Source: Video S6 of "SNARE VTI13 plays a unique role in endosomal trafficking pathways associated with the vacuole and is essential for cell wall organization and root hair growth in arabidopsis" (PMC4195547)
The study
The authors examine VTI13, a vesicle-fusion (SNARE) protein of Arabidopsis thaliana, asking where it sits inside root hairs and what it does in root hair growth. They use mutants, GFP fusions, drugs and microscopy.

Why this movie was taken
It is one of a set comparing root hairs after vehicle (DMSO), 10 μM or 50 μM brefeldin A (BFA), a fungal toxin that inhibits ARF-GEFs needed for vesicle trafficking; this is the 50 μM treatment. A 5-day-old seedling expressing 35S:GFP–VTI13 was treated for 10 min at room temperature, then imaged in the treatment solution. Green is the GFP–VTI13 fusion protein. Red is FM4-64, a lipophilic dye that labels the plasma membrane and internal membranes involved in endosomal trafficking. Single panel, laser scanning confocal, 63× oil objective, 70 frames. Whether the plant background is wild type or complemented vti13 is not stated for this movie. The frame interval is not given; a scale bar is drawn without a printed length (5 µm in the related figure).

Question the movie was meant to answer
How are the GFP–VTI13-labelled compartments arranged, how do they behave over time under this treatment, and how does their signal relate to FM4-64?

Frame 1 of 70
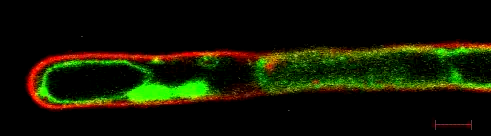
A root hair is a single epidermal cell that elongates only at its tip. Actin-guided secretory vesicles normally fuse in a cytoplasm-rich apex, endocytosis recovers membrane, and the vacuole fills the shank behind. SNAREs such as VTI13 help vesicles fuse with their target membranes, and in plants related VTI proteins serve routes through the trans-Golgi network and to the vacuole. BFA blocks sensitive ARF-GEFs, so this experiment probes whether VTI13 membranes keep their form and movement when vesicle formation is impaired, and whether endocytosed FM4-64 joins them.

After at least 10 min in 50 μM BFA, this hair does not show a normal growing apex. GFP–VTI13 outlines a large, dark-lumened compartment, probably vacuole, that reaches almost to the tip and leaves only a thin rim of cytoplasm. Further membranes cross the shank, so the vacuolar system looks divided into compartments. Just behind the apical one, GFP–VTI13 fills a dense mass against the plasma membrane, possibly clustered or stacked membranes; saturation hides its structure and could mask weak FM4-64. FM4-64 remains mainly at the plasma membrane, with a few internal patches and little on the apical compartment's membrane. One frame cannot show whether BFA caused this arrangement or whether growth has stopped.

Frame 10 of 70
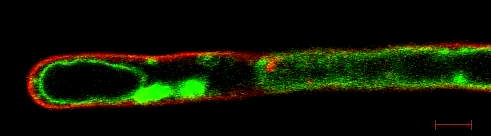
The VTI13 membranes are still being remodelled, but locally rather than by long-range traffic. The dense GFP–VTI13 mass behind the apical compartment starts as two joined lobes. Its bridge thins gradually, and by now the lobes are separate rounded bodies, still close to where they began. Cytoplasmic forces or membrane tension may be drawing apart two clustered compartments; a connection could also persist outside this optical section, so fission is not proven.

The apical compartment's boundary also bends: its rear shoulder draws in from the plasma membrane and the lumen becomes more tapered. That is what a flexible, probably vacuolar, membrane would do as the cytoplasm around it shifts. At its front, a bright VTI13 body wedged in the thin apical cytoplasm flattens along the compartment and is gone by about frame 6, either spreading into that membrane or leaving the section.

The small cortical GFP–VTI13 bodies along the flanks and the internal FM4-64 patch hardly move, unlike the rapid streaming typical of growing hairs. FM4-64 remains mostly at the plasma membrane, with no clear gain on the apical compartment's membrane, and the tip does not measurably advance. With the frame interval unknown, this cannot establish that growth or endocytosis has stopped.

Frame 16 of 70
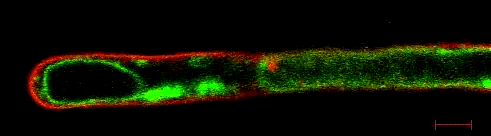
The VTI13 membranes remain mobile under BFA, and their movement now has a direction on each side of the hair. Along the flank holding the dense mass, both GFP–VTI13 bodies creep away from the tip, and a bright cortical body farther down the shank, nearly still until now, slides steadily the same way by roughly two-thirds of the scale bar. On the opposite flank, two fainter bodies drift slightly tipward. Opposed drift suggests slow cytoplasmic circulation, probably actomyosin-driven, though the tracers are few.

The separated lobes are not simply moving apart. The rear one first stretches forward until the two almost touch, then shifts rearward, reopens the gap and loses some of its brightness. This fits deformable membrane clusters carried in moving cytoplasm; the dimming could be thinning or departure from the optical section.

The apical compartment flattens at its tip-facing end, still bounded by GFP–VTI13. The FM4-64 patch stays put, and FM4-64 shows no clear gain on VTI13 membranes.

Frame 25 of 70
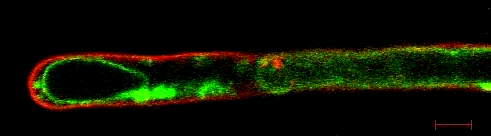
The VTI13 membranes keep deforming, but the direction changes: the dense GFP–VTI13 mass, which was creeping rearward, now extends tipward. Most of this shift comes early, as a notch divides the mass into two touching lobes and the front lobe slides beneath the apical compartment; slower spreading along its flank follows. The body behind it stays almost in place, so my steady circulation no longer fits. Back-and-forth actomyosin forces, or pushing by neighbouring vacuoles, are more likely.

The apical compartment tapers rearward over the advancing lobe, and its tip-facing end rounds again. That suggests mechanical coupling or membrane contact, but fusion is not shown. A small VTI13 body also becomes clearer in the apical cytoplasm, while in the shank a curved VTI13 membrane resolves, probably a vacuole's end.

FM4-64 still hardly labels the apical compartment's membrane. Mixed signal beside its internal patch suggests closely apposed or shared membranes; overlap at the lobe's cortical edge may simply be proximity to the plasma membrane.

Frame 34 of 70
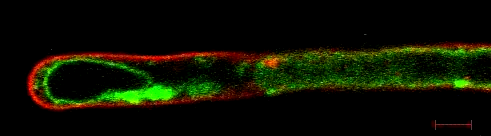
The cytoplasm along the flank with the dense mass is now moving toward the tip. The bright GFP–VTI13 cortical body far down the shank, which earlier slid rearward, travels steadily tipward by roughly two-thirds of the scale bar, while the dense mass spreads forward beneath the apical compartment. Two separated structures shifting the same way favours a reversing, probably actomyosin-driven flow over local pushing alone.

The body behind the dense mass progressively loses GFP–VTI13 signal and becomes a broad, diffuse patch. Its neighbour stays bright, so bleaching is an unlikely explanation. The membranes are probably spreading out or leaving the optical section; degradation is not shown.

The apical compartment shifts slightly rearward, leaving a somewhat wider cap of cytoplasm behind a stationary tip, so the cap reflects vacuole displacement rather than growth. The internal FM4-64 patch becomes more compact, with mixed signal, but the apical compartment's membrane still gains no clear FM4-64.

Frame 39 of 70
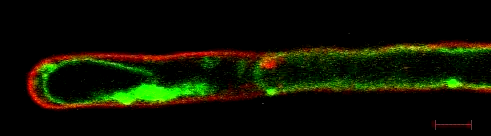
The VTI13 membranes behind the apical compartment come back into view mainly because the optical section shifts, not because they suddenly reconnect. Through frame 38 the patch that had faded stays dim, meeting the dense mass by a faint bridge. It then brightens in a single step, at the same moment that the VTI13 haze across the distant shank drops by about a third and gives way to a darker lumen with clearer edges. Changes this abrupt, so far apart, point to a new focal level. The earlier fading was therefore probably membrane lying partly outside the section rather than lasting loss, and contact between patch and mass is not evidence of fusion.

Before that step, real movement continues. The cytoplasm still drifts tipward along this flank, carrying the far cortical GFP–VTI13 body by nearly a quarter of the scale bar. A faint body on the opposite flank edges rearward, so the opposed drift seen earlier may have reversed, probably through actomyosin forces. A small VTI13 body brightens at the front corner of the shank compartment, on the flank of the mass, and VTI13 membrane gathers into a brighter spot in the apical cytoplasm, while the tip stays still.

The apical compartment's rear end tapers into the mass. FM4-64 remains concentrated in its patch, without clear gain on these membranes.

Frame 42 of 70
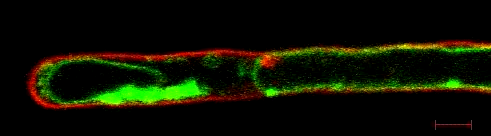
The bright tail and the dense GFP–VTI13 mass now move together toward the tip. The tail brightens to match the mass over successive frames, this time without a matching change along the shank, while the front of the mass advances by about 0.4 of the scale bar and its central hump slides forward by a similar distance. The rear moves less. This fits a deformable membrane cluster pulled or sheared by moving cytoplasm, though it does not prove fusion.

The far cortical VTI13 body has stopped, so my uniform tipward flow along this flank no longer fits; forces near the mass, probably actomyosin, must act locally.

The last step must be read differently. Between frames 41 and 42 the apical compartment's rear end appears about a quarter of the scale bar farther back and rounder, the bright VTI13 spot in the apical cytoplasm disappears, and the shank lumen darkens, all together. The optical section has probably shifted again, so neither a rearward move of the compartment nor dispersal of that spot is shown. The tip does not advance, and the cap of cytoplasm keeps its width. FM4-64 stays in its patch and at the plasma membrane, without clear gain on the apical compartment.

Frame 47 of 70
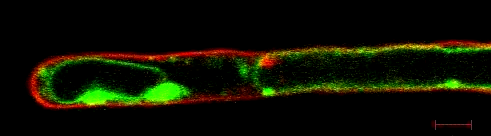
The dense VTI13 membranes gather into two mounds while the whole body is carried tipward. The GFP–VTI13 strip's leading and trailing edges each advance by about half the scale bar. Once the two crests are distinct they travel in step, staying nearly two bars apart, so the halves are not being pulled away from each other. The strip between them thins to a narrow bridge along the plasma membrane, probably because its membrane is drawn into the mounds, although some may have left the section. This fits a deformable cluster transported by, probably, actomyosin-driven forces, with its material redistributing on the way; neither full fission nor fusion is shown.

The apical compartment's lumen bulges into the space above the bridge while its rear end nearly holds position. Its probable vacuolar membrane may be pressing between the mounds or simply settling as the strip thins.

Farther back, both bright cortical VTI13 bodies stay put, supporting local forces, while a faint body on the opposite flank fades, perhaps leaving focus. FM4-64 stays in its patch and plasma membrane, and the tip does not advance.

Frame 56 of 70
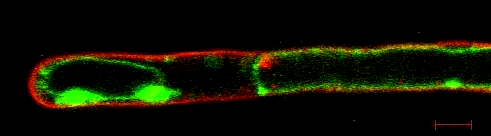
The cytoplasm along this flank is still carrying the dense VTI13 membranes toward the tip, and they have nearly reached the apical dome. The front GFP–VTI13 mound advances by nearly two-thirds of a scale bar, moving, pausing briefly and moving again before slowing, while the rear one follows by about a third, so the crests draw apart and the cluster is stretched. The thin bridge along the plasma membrane persists, so the halves remain at least closely linked. Uneven progress fits intermittent actomyosin pulling, although the motor is not shown.

The front mound now indents the apical compartment near its tip-facing corner on that flank, as expected of a flexible vacuole sharing a confined space, and the compartment's front edges slightly tipward, narrowing the cap. In that cap a small VTI13 body becomes bright around frames 48–54 and then dims, so membrane is also regrouping there. The tip stays still, so arriving membrane is not producing visible growth.

Farther back, the nearer cortical VTI13 body edges tipward and meets the front membrane of the shank compartment, which becomes sharper, through movement or a focal shift; the far body stays put. The adjacent FM4-64 patch rounds up, still without clear dye transfer to the dense mass or apical compartment.

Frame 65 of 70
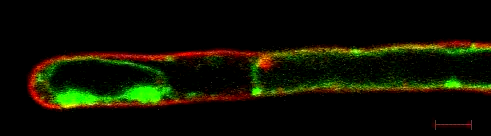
The front of the dense mass has nearly stopped advancing and the rear is closing on it. The leading edge of the front GFP–VTI13 mound stays just behind the dome, while the rear mound moves tipward by roughly a quarter of the scale bar, mostly early and then slowly. The main change lies between them: the gap separating their facing edges closes from about 0.7 to 0.2 of the scale bar as the thin bridge becomes a thicker, diffuse strip, although the two crests remain about two bars apart. Membrane is therefore spreading into the link more than the mounds are converging, as expected of a deformable cluster whose leading part meets resistance in the crowded tip. Loss of actomyosin pull at the front would look similar.

The apical compartment yields: its floor lifts between the mounds, yet its rear end hardly moves, so mass and vacuole need not travel together. The nearer cortical VTI13 body moves slightly tipward, straightening the shank compartment's front membrane; the far one stays put. Near the end, a small VTI13 body becomes visible in the thin cytoplasm behind the rear mound and moves tipward by about a quarter of the bar in one step, so some small membranes move faster than the mass.

FM4-64 keeps its patch beside the shank compartment's front membrane. A faint, flickering trace at the apical compartment's rear end may be a neighbouring endosome, too weak to show dye transfer. The tip does not advance.

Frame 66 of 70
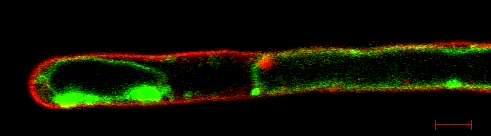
The dense VTI13 membranes change little in this single step, and the two mounds stay linked along the flank. The GFP–VTI13 signal in the front mound reaches only slightly closer to the dome, and its rear shoulder becomes a more distinct lobe. The rear mound holds its place, and the strip between them persists. Membrane may be redistributing within the cluster, but a shift this small could also be a change in the optical section, so fission is not shown.

Transport has not stopped altogether. The small VTI13 body behind the rear mound rounds up and moves on toward it, by between a tenth and a fifth of the scale bar, while its surroundings stay still, so this is movement in the cytoplasm rather than a shift of the whole hair.

A thin VTI13 boundary is easier to see at the apical compartment's front, next to the mound, consistent with a vacuolar membrane separating lumen from cap cytoplasm. In that cap, a weak FM4-64 haze mixes with GFP–VTI13 in both frames. It could be small endosomal membranes or out-of-focus plasma membrane from the curved dome, so it is not evidence of new uptake. The shank compartment, its FM4-64 patch and the tip stay essentially still.

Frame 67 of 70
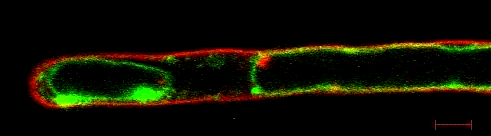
The VTI13 membranes probably did not reorganise in this single step. The dense GFP–VTI13 mounds shrink, both cortical bodies dim or flatten, the FM4-64 patch becomes smaller, and the shank lumen darkens, all at once along the hair. Such distant structures changing together points to a shifted optical section, as between frames 38 and 39 and between 41 and 42, so the smaller mounds are not evidence of membrane loss or dispersal.

The new section shows the compartments more clearly. GFP–VTI13 follows the rounded rear end of the apical compartment and curves along the shank compartment's front into its sides, as expected of closed, separate vacuoles pressed into thin cortical cytoplasm. Mixed signal along the shank probably reflects vacuolar membrane lying close to the FM4-64-labelled plasma membrane.

Between these compartments, the faint VTI13 body on the opposite flank has a rounded outline again. It was a ring in the first frames and has kept roughly this place since, so a small vacuole or enlarged endosome is likely. The FM4-64 trace at the apical compartment's rear end is brighter in this section, while most of that membrane stays unlabelled. The tip does not advance.

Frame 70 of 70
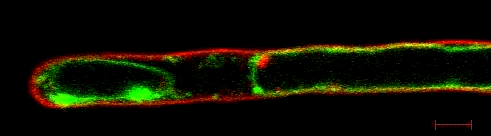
The VTI13 membranes finish the movie with only small, local shifts. The front GFP–VTI13 mound creeps slightly closer to the dome and the rear one edges tipward by about a seventh of the scale bar, so the cluster stays linked along the flank. On the opposite flank, a cortical VTI13 body in the shank slides tipward by just over half of the scale bar, slowing at the end, and spreads into a diffuse streak, suggesting that weak, probably actomyosin-driven movement continues.

The small compartment on the opposite flank loses its sharp outline but remains in place, which probably reflects its position in the section. The FM4-64 trace at the apical compartment's rear end also stays in place, just inside the VTI13 boundary, but weakens after its peak in frame 67; it may be a membrane body pressed into the vacuole or lying above or below it.

FM4-64 still does not spread along the apical compartment's membrane. Under 50 μM BFA, this hair keeps VTI13 on vacuole-like membranes and deformable clusters that move intermittently, without visible tip growth. The DMSO companion hair also shows VTI13-bounded, vacuole-like spaces reaching the apex and no visible tip advance, so neither feature can be assigned to BFA here. Its VTI13 lies instead in many small bodies, several sharing FM4-64, with no dense mass, but one hair per treatment is only a suggestion.

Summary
A growing root hair normally supplies its tip with secretory vesicles, while endocytosis recovers membrane and the vacuole fills the shank. SNAREs such as VTI13 help membranes fuse along these routes; in root hairs VTI13 is reported at Golgi, trans-Golgi network and vacuole membrane (PMC8964185). In this hair, after at least 10 min in 50 μM BFA, the tip does not visibly advance over 70 frames. GFP–VTI13 bounds a large apical compartment, probably vacuole, and a shank compartment behind it. It also fills a dense cortical mass, probably clustered membranes.

The mass splits into lobes by frame 10, edges rearward by frame 16, then turns tipward by frame 25. Its faded rear part reappears at frame 39, mainly through a shift of the optical section. The mass gathers into two linked mounds by frame 47, is stretched by frame 56 as the front outpaces the rear, and stalls near the apex by frame 65 while the link thickens. Its front ends about two scale bars nearer the tip. The apical compartment bends around it. Intermittent actomyosin forces probably drive this movement. FM4-64 stays mainly at the plasma membrane and in a few patches.

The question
The movie answers this partly. Arrangement is clear: GFP–VTI13 lies on vacuole-like membranes, a dense cortical mass, small cortical bodies and one small ring-shaped compartment (frames 1, 42, 65, 70). Behaviour is also clear: compartments persist and deform, and the mass and some bodies move intermittently and reversibly (frames 10–65). Abrupt changes at frames 38–39, 41–42 and 66–67 occur along the whole hair at once and are probably section shifts, not membrane events.

The FM4-64 relationship is less certain. The apical compartment's membrane gains no clear dye, and the main FM4-64 patch adjoins VTI13 membrane with only local mixed signal (frames 25, 65, 70). Mixed signal along the shank may only reflect vacuole pressed against plasma membrane, and saturation could hide dye in the mass.

The companion movies help a little. The DMSO hair also has VTI13-bounded, vacuole-like spaces up to its apex and no visible tip growth, so these are not specific to BFA. It has many small VTI13 bodies, several with FM4-64, and the 10 μM hair has a cytoplasm-rich apex with a VTI13 network and mixed bodies near the tip. Neither shows a dense mass like this one. With one hair each, different display levels, no stated frame interval and no pre-treatment images, a BFA effect is suggested but not established.

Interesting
1. The dense mass migrates to the apex without visible tip growth (frames 25–65). Membrane delivery may be uncoupled from secretion, or the mass may be vacuolar or aggregated membrane. In root cells, BFA compartments gather FM4-64 in their core (PMC4180857); this mass shows little, so it may be different, unless dye arrived late or is hidden by saturation. The movement is well supported; its identity is not. Unsaturated imaging with TGN, endosome and tonoplast markers, correlative electron microscopy, and latrunculin or myosin inhibition would test identity and motor.

2. The apical compartment reshapes around the mass, yet its rear end hardly moves while the mass travels (frames 47, 65). This suggests mechanical crowding, perhaps with membrane contact. I am moderately confident of crowding and unsure of contact. Three-dimensional time-lapse, lumen dyes and photobleaching one membrane while watching for exchange would separate these.

3. An FM4-64 patch stays beside the shank compartment's front membrane throughout, shifting only slightly, while nearby VTI13 bodies move. It could be a docked endosome or a BFA-induced aggregate that does not transfer dye. Its persistence is clear; its cause is a guess. FM4-64 pulse-chase, endosomal markers, BFA washout and many matched DMSO hairs would test it.

